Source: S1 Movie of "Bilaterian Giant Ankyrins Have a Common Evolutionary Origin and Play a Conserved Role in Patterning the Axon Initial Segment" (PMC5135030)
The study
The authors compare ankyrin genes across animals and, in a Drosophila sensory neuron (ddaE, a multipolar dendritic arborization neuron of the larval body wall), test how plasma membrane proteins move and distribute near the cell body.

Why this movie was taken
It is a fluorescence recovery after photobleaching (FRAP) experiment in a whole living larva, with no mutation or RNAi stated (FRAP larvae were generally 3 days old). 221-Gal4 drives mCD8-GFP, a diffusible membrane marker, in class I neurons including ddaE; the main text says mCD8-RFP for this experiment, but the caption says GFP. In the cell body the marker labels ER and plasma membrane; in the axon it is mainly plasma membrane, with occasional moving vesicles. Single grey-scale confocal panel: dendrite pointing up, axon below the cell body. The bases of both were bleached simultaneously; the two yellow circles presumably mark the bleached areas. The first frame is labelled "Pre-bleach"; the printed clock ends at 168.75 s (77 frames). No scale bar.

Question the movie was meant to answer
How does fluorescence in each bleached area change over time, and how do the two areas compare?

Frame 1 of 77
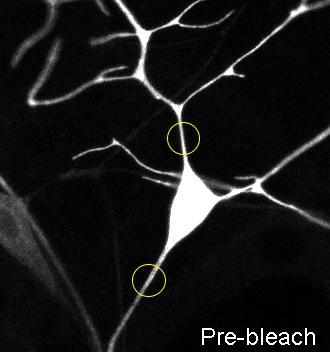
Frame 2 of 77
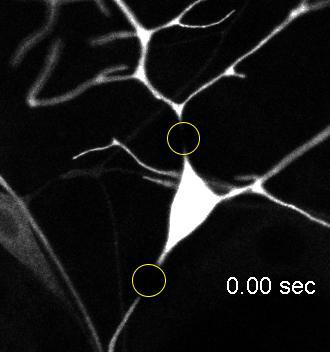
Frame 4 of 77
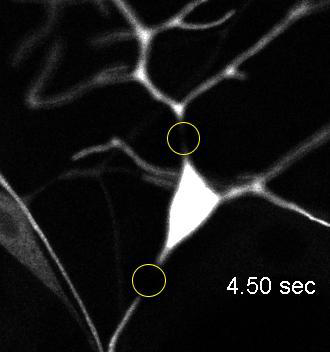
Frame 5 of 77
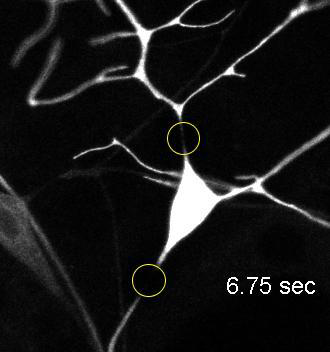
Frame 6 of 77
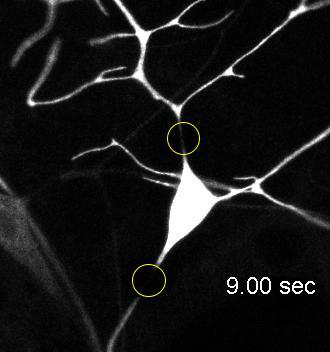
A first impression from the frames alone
The axon base regains several times less membrane marker than the dendrite base of the same neuron. Seen: both bases start with similar summed signal and are nearly dark at 0.00 s. The dendrite base reaches about a quarter of its start by 31.50 s, about half by 90 s and somewhat more than half by the end. The axon base reaches only about a tenth. Both were bleached together in one cell, so protein age, temperature and expression are matched. Established: ankyrin-based axon initial segments slow membrane diffusion in vertebrate neurons. Inference: this fly axon base also restricts exchange of a membrane protein with no known partner there. The movie was made to test this, so it is expected; it is one neuron, with moving focus and a dimmer distal supply in the axon.

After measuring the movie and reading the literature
Fly axon base slows membrane protein exchange
In one living fly sensory neuron bleached at two places at once, a membrane marker returned to about 60% of its starting level at the base of the dendrite but only about 13% at the base of the axon, which is the result the movie was published to show.

A protein that floats freely in the cell membrane should refill a bleached patch from both sides. In this one larval sensory neuron the bases of the dendrite and axon were bleached together, and the first reader saw the dendrite refill several times more. The pixels agree. Both segments started with similar summed signal (773 and 724) and went to about zero. The dendrite reached 0.28 of its start at 31.5 s, 0.53 at 90 s and 0.61 over the last ten frames; the axon reached 0.08, 0.09 and 0.13. The dendrite is ahead in 75 of 75 frames.

The movie cannot test cause: one cell, one optical plane, no ankyrin loss. Focus changes move the dendrite value strongly (detrended correlation -0.87), and the distal axon shifts sideways in 19 of 76 frames. Leaving those frames out still gives 0.60 against 0.12, so the direction is secure and the exact ratio is not.

The reader worried that the axon has a dimmer supply. I fitted diffusion using each segment's own starting gap and measured neighbouring signal. The dendrite fits about 2.2 px2/s and the axon 0.33. With the dendrite's rate the axon should have ended at 0.25 to 0.47, depending on where the boundary is set, but it ended at 0.115. Supply therefore explains part and, under the tightest boundary, a good part, but a 2.2 to 4.1-fold shortfall remains. Slow movement and a partly immobile pool fit almost equally well.

The source paper states and plots the same result. It says of this movie that recovery into the axon is very limited. Fig 7 gives about 0.81 for 14 dendrites and 0.34 for 13 axons in 3-day larvae, while 2-day axons recover well. Fig 8 places the restriction in the first 15 micrometres. An ER marker recovers equally at both sites, and in the S5 example the axon still recovers poorly after the neighbouring ddaD neuron is removed. Reducing the giant ankyrin Ank2L, or disrupting its exon, raises axonal recovery, though not to dendrite level. One point does not fit a simple ankyrin wall: tagged Ank2L4 peaks farther out, near 40 micrometres, where recovery is normal.

These population data support the reader's inference of restricted exchange; the ankyrin link is theirs and not shown here. Related work exists in worm PVD neurons and cultured fly neurons. The observation is real, the interpretation is supported, and it is the published purpose of the movie, so it is ordinary for this scan.

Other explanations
1. Poorer supply or longer gap at the axon, mobility equal: gaps below 50% of start span about 35 px (dendrite) and 39 px (axon). Supply does matter: with the tightest boundary equal mobility predicts only 0.25, but that is still 2.2-fold above the 0.115 seen. Contributory; about 0.05 as main cause. 2. Focus or movement: moves the dendrite value strongly and the distal axon sideways, yet the difference survives leaving shifted frames out and holds in 75 of 75 frames. About 0.02. 3. Saturation or display clipping: soma and flanks clipped, measured axon not; about 10% of background pixels are zero. May alter the size. About 0.02. 4. ER-borne marker adding to dendrite refilling: the paper says mCD8 is in ER and membrane in the cell body but mainly membrane in the axon. Not testable in this movie. Against a large role: distal axon sites recover to 0.62 and 0.73. About 0.1 as a substantial contributor (may act together with the main cause, so these need not sum to one).

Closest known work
PMC5135030 (opened): the source; same neuron, sites and conclusion, with populations and ankyrin loss; this simultaneous-bleach cell is described but I saw no curve for it alone. Nothing of biological substance is left as new. PMC9433327 (passages opened): C. elegans PVD neuron, membrane protein dynamics in dendrite versus AIS given as evidence of a diffusion barrier; other animal, later. PMC5288716 (passages opened): cultured Drosophila neurons, barrier at an intra-axonal boundary; in culture, not at the axon base in a live larva. PMC4051194 (abstract only): GABA-A receptor mobility lower in the AIS than in dendrites.

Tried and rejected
First width profile contaminated by the yellow ring, replaced by ring-excluded measurement. Soma correction rejected: soma saturated. Drift, repeats, focus, saturation and local axon shift checked. Supply and gap length tested by swapping the two fitted rates, over three boundaries: they explain part. An immobile-fraction model could not be told from slow diffusion.

